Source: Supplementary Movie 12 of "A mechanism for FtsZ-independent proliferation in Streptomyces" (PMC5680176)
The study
The authors film Streptomyces, bacteria that grow from the cell tip as branching filaments (hyphae), in microfluidic devices. They compare wild type with a mutant lacking the division gene ftsZ, mostly in S. venezuelae, and ask how hyphae are divided into compartments and how they respond to damage.

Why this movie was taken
Others had reported membrane structures inside hyphae ("cross-membranes"), distinct from ordinary cross-walls. To check whether the species matters, the authors filmed a second one, wild-type S. coelicolor (strain M145), starting from spores, in TSB medium in a home-made agarose microfluidic device. No ftsZ mutant is shown. Single greyscale panel: fluorescence of the membrane dye FM5-95 (0.5 µg/ml); brighter means more dye signal. Images were acquired every 15 min and are played at 7 frames per second; some frames in the file may be repeats. No clock or scale bar is printed. This is example 1 of 2.

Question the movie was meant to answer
How is membrane staining distributed in the cells and hyphae, and does it change over time?

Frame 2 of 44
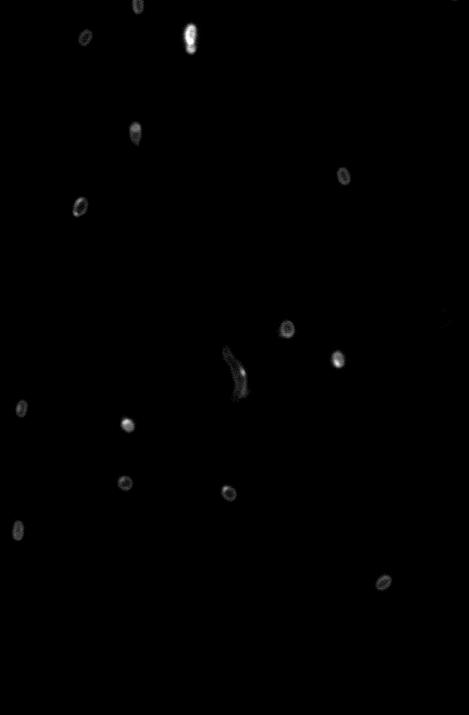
Most of these S. coelicolor cells are still ungerminated or only beginning to germinate. Each is a separate oval spore with FM5-95 outlining its edge and a darker interior, and most have no germ tube. FM5-95 is a lipophilic dye that fluoresces when it inserts into membrane, so a rim is what an intact cell should show if the dye reaches mainly its plasma membrane, perhaps with some binding to the spore envelope.

In Streptomyces generally, a spore in rich medium rehydrates, swells and pushes out one or two germ tubes. These elongate at their tips, where DivIVA-based complexes direct new wall synthesis, and later branch. FtsZ builds occasional cross-walls, which split hyphae into long compartments without separating them. Cross-membranes would partition the cytoplasm by membrane instead, and the movie tests whether the dye reveals such internal structures in this species.

The cells already differ. A few spores stain brightly throughout or at one end, probably because dye has entered damaged cells or because they hold extra internal membrane. The brightest has a small bulge at one end, possibly an emerging germ tube or an attached second spore. One longer, faint body with a single bright spot is probably a living young hypha, because its narrow end already reaches farther than it did 15 min before.

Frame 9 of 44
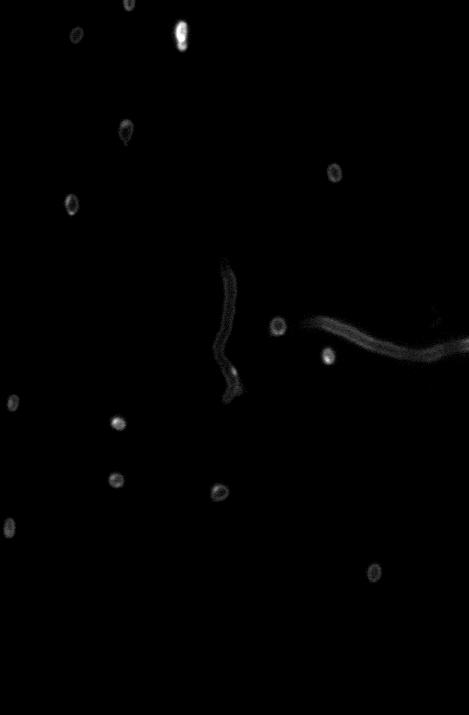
The long faint body is clearly a living hypha: it has more than doubled in length. Nearly all the growth is at one end, as polar wall synthesis predicts, while the opposite end barely changes. Its tip advances roughly twice as fast late in the interval as at the start, probably because a longer stretch of cytoplasm now supplies it.

The bright FM5-95 spot stays in the old part instead of travelling with the tip. That fits a fixed membrane patch, though one plane cannot distinguish an infolding from a dye aggregate. The new section shows two thin edges and no resolvable crossing band, so no cross-wall or cross-membrane is evident there yet.

A second, more strongly stained hypha has grown in from outside the field, extending faster still. Most spores remain ungerminated; one has a narrow protrusion, probably an early germ tube, and the brightest spore has not grown.

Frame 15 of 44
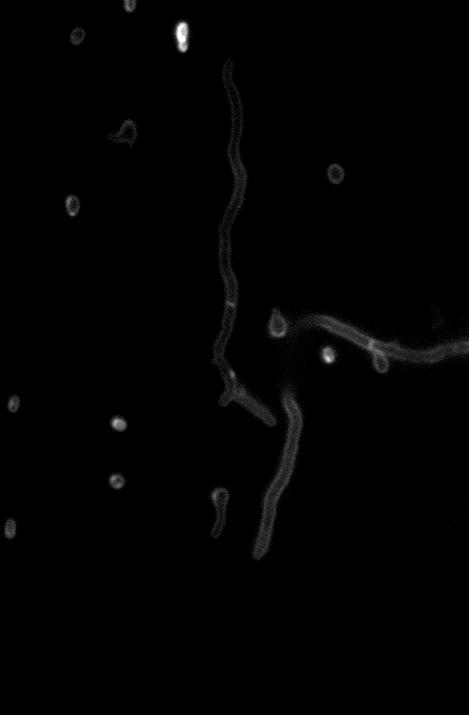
The hyphae now begin to compartmentalize. In the older part of the central hypha, a thin FM5-95 band spans the full width, faint at first, then sharper and fixed in place while the tip keeps accelerating: it moves about two and a half times faster than at the last note, roughly in step with the hypha's own lengthening. Growth in proportion to length fits a tip fed by an expanding stretch of cytoplasm. A similar band forms in the neighbouring hypha, where a drifting spore has lodged against it, so part of that bright mark may be overlap. The bands' straightness, persistence and distance from the tips suggest FtsZ-built cross-walls, but membrane dye alone cannot exclude cross-membranes. The older bright spot persists, with no band forming from it.

The central hypha's basal end, quiet until now, sends out a second, fast-growing filament, so a new polar growth site is active there. The neighbouring hypha probably dipped out of focus and re-emerged as the long filament beyond, since a faint haze links them.

Spores germinate asynchronously: one extends a clear tube, another starts bulging. The earlier narrow protrusion did not elongate; that spore grew from its side instead. The brightest spores remain inert, consistent with damage.

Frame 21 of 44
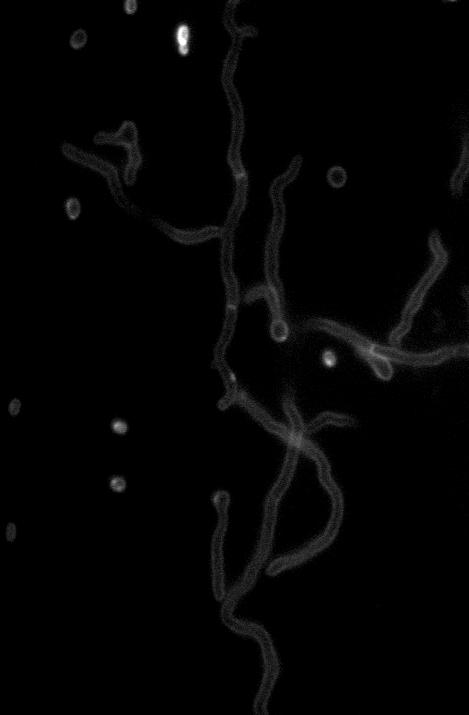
The colony switches from extending a few tips to multiplying them. The central hypha sprouts a side branch far behind its tip, then lays down a second straight FM5-95 band farther toward that tip; the branch now lies between the two bands. Subapical branching fits new DivIVA foci recruiting wall synthesis, though DivIVA is not imaged. The branch fades and reappears as it grows, probably by leaving the focal plane. The neighbouring hypha also branches near its band.

Both central-hypha bands stay fixed and sharp, and are brighter than the side walls, as two closely apposed septal membranes would be. The old spot still forms no band. The bright patch where the basal filament crosses another hypha is overlap.

The teardrop-shaped spore extends a germ tube that soon branches. Another spore adds a second tube near its stalled protrusion, so I may have dismissed that too early. The strongly stained spores remain inert.

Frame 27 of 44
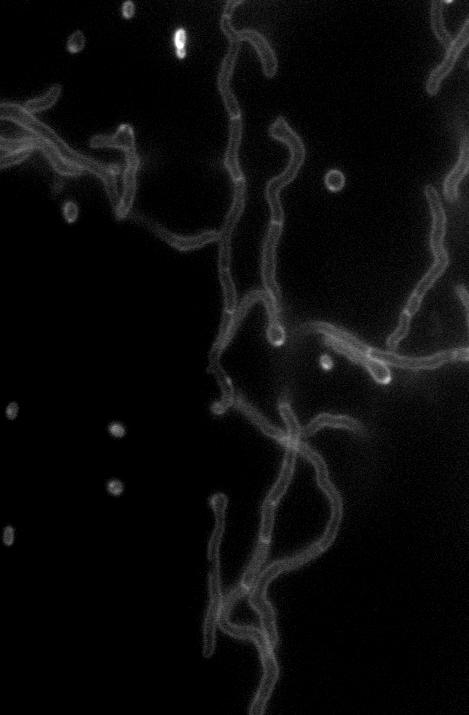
The hyphae move from mainly extending to mainly subdividing. Tips advance quickly at first, then slow sharply, and several almost stop: the central hypha's upper side branch lengthens and curves before stalling, as does the germ tube beside it, whose tip becomes blunt and angular. Because separate germlings slow together, a shared cause such as light or dye stress, or nutrient or oxygen limitation, is plausible, but the movie cannot distinguish these.

Septation does not need fast tip growth here. The long lower filament gains three FM5-95 bands in succession, and new bands appear in the central hypha, the neighbouring germ tube and the right-hand hypha, all behind the tips. They are thin, transverse and stay in place, as cross-walls would be, although in S. coelicolor some membranes of this thin form carried no detectable wall label (PMC4909990). The old bright spot still has not become a band.

Staining becomes more uneven. Hyphal envelopes and several rim-stained spores brighten by half to twofold, while the inert, strongly stained spores do not, so display scaling alone is an unlikely cause; growing cells probably take up more dye or add membrane. FM5-95 also starts to concentrate at the closed, basal ends of germinated spores, roughly doubling there, which may mark old poles collecting membrane.

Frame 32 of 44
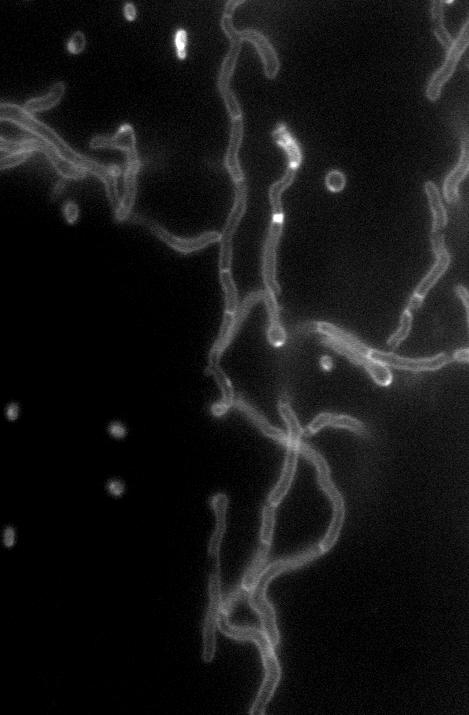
One compartment now fails abruptly while its neighbours survive. The end compartment of the upper germling, whose tip had stalled and turned blunt, loses integrity within a single 15-min interval. FM5-95 floods an irregular mass at its apex and forms a bright plug on the tip side of the existing band; the stretch between stays dim, looks thinner, and the tip pulls back slightly. This suggests lysis with turgor loss, the membrane collapsing to both ends, though a surviving middle segment sealed off by new membrane is possible. The pattern then holds still.

Basal to the band, the hypha keeps its width and outline, so the band is probably a sealed partition that contains the damage. The patch at the germling's spore end is different: it was already bright before the failure and had built up gradually, as similar patches do at the ends of other spores, so it is not a product of this lysis. The sudden bright membrane beyond the band reports injury rather than normal septation.

Elsewhere tips have nearly stopped while transverse bands sharpen, including one at a side branch's base. The right-hand hypha develops dim gaps, either local membrane loss or focus. What triggered the failure is not visible; stalled growth, light or dye stress are candidates.

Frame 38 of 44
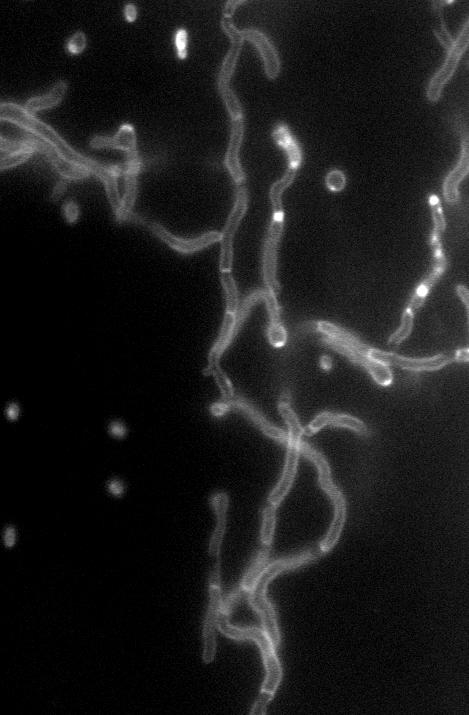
A second end compartment now fails abruptly, this time in the right-hand hypha, which held steady for several frames. Within one 15-min interval its tip pulls back and narrows, FM5-95 gathers in bright beads along it, and a large bright plug forms on the tip side of the nearest existing band. Tip retraction suggests turgor loss, with membrane collapsing into clumps or dye reaching newly exposed internal membrane. The pattern then barely changes, so the failure is fast and not repaired during this interval.

The next band toward the base also brightens to a point, so the short compartment between the bands may be affected too. Beyond it, the basal segment keeps its outline, again consistent with cross-walls confining damage. The dim gaps I noted earlier lay in the part that failed, so they may have been early injury, though focus remains possible.

The first damaged germling stays stable, its middle segment still outlined. Tips elsewhere are essentially stalled, yet a new transverse band appears in the long lower filament, so septation continues in surviving hyphae.

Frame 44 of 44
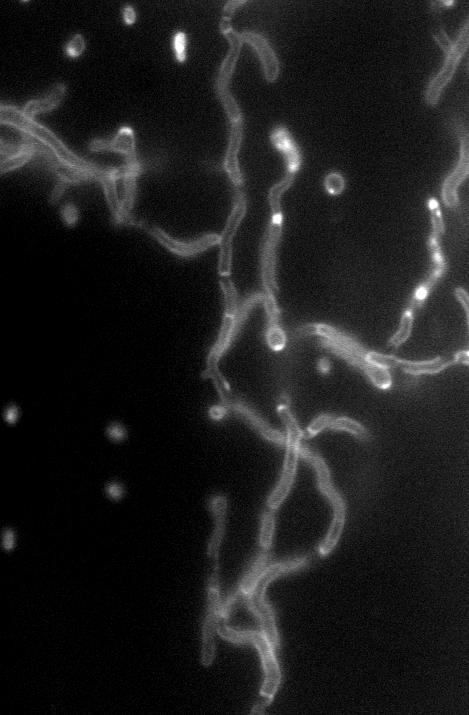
The colony is now almost arrested: tips hold their positions, and the two failed compartments neither regrow nor spread their damage over about 1.5 h. Their bright FM5-95 plugs persist, while the segments basal to them remain outlined. Stable containment supports sealed compartments, although the dye does not prove that those neighbours are still metabolically active.

Membrane is still being locally rearranged. Near the upper end of the central hypha a second transverse band forms close to an older one, beside the stalled side branch, so partitioning continues without growth. A bright mark also builds up in the long lower filament, not at its tip but at the older end, where the filament leaves the focal plane toward the neighbouring hypha; it could be a late septum or a membrane clump. In the curved filament from the central hypha's base, the envelope just beyond an existing band fades to about half its brightness before this interval, relative to the hypha behind it. That gradual dimming may be local membrane loss, shrinkage or a focus change, but there is no beading or collapse.

Across the movie, staining shifts from spore rims to hyphal envelopes, fixed transverse bands, patches at spore ends and, after injury, clumps. Some bands could be cross-membranes; a wall or FtsZ marker would be needed to distinguish them from cross-walls.

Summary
Streptomyces hyphae grow by adding wall at their tips, branch behind them, and divide internally without separating. Times assume frame 1 is 0 h; no consecutive frames are identical. At 0.25 h most cells were spores with FM5-95 rims, beside one young hypha. By 3.5 h that hypha had extended severalfold, its tip speeding up roughly in step with its length, and had begun growing from its other end; some spores had germinated, and the first full-width bands had formed (from 3 h). Branching spread by about 5 h. By 6.5 h tips had slowed sharply, while bands kept appearing well behind them, so subdivision did not depend on rapid extension. Two end compartments then failed, between 7 and 7.25 h and between 8.25 and 8.5 h, each within one imaging interval. Membrane dye collapsed into clumps and plugs beside existing bands, while basal segments kept their outlines. By 10.75 h growth had almost stopped and neither failed compartment had regrown. Containment suggests that the bands are sealed partitions. Light, dye, nutrients or oxygen could explain the arrest; the movie cannot say which.

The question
Partly answered. FM5-95 staining is uneven and changes over time. It outlines most spores, fully stains a few (frame 2), then outlines growing hyphae and marks thin transverse bands (frame 15). Bands become more numerous behind tips and branches (frames 27 and 32), stay in place and often sharpen; new ones still form after growth has nearly stopped (frame 44). From about frame 24, bright patches build up gradually at the ends of several spores, including germinated ones, without collapse. Plugs and beads instead appear abruptly in failed compartments (frames 32 and 44) and mark injury rather than ordinary partitioning. Hyphae and rim-stained spores brighten strongly while the inert, strongly stained spores do not, so display scaling alone is unlikely; more dye uptake or more membrane is probable. The movie shows transverse membrane partitions in S. coelicolor, but cannot tell cross-membranes from FtsZ-built cross-walls: there is no wall marker, FtsZ marker or ftsZ mutant, and some thin, cross-wall-like membranes in this species lacked detectable wall label (PMC4909990). The plugs might include new sealing membrane.

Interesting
1. Both failed end compartments had stalled, and the right-hand one showed dim gaps beforehand (frame 32). In the study's second S. coelicolor movie a stalled, swollen end compartment also collapses into plugs and beads within one interval. Stalled apical compartments may be fragile. This is tentative, with three cases and many stalled tips surviving, including a filament whose envelope dims beside a band by frame 44 without collapsing. Vary light and dye doses, and add a death stain and cytoplasmic GFP to time leakage.

2. In the first failed germling, a dim, narrowed middle segment keeps its outline between two bright plugs (frames 32 and 44). It could be an emptied envelope, or cytoplasm rescued by rapid membrane sealing. I cannot choose. Laser damage with cytoplasmic GFP, photobleaching and a wall label would test whether it is sealed and alive, and repeating this without FtsZ would test its role.

3. One rim-stained spore right of centre rounds up and about doubles its outlined area by frame 21 but never forms a tube; from about frame 27 a bright membrane spot grows at one place on its rim. It may have swollen yet failed to establish a growth pole, while still gathering membrane at one site as the germinated spores do at their ends. Confidence in the swelling is moderate, because rotation could contribute, and low for the cause. Image DivIVA and new wall synthesis in three dimensions, then supply fresh medium.

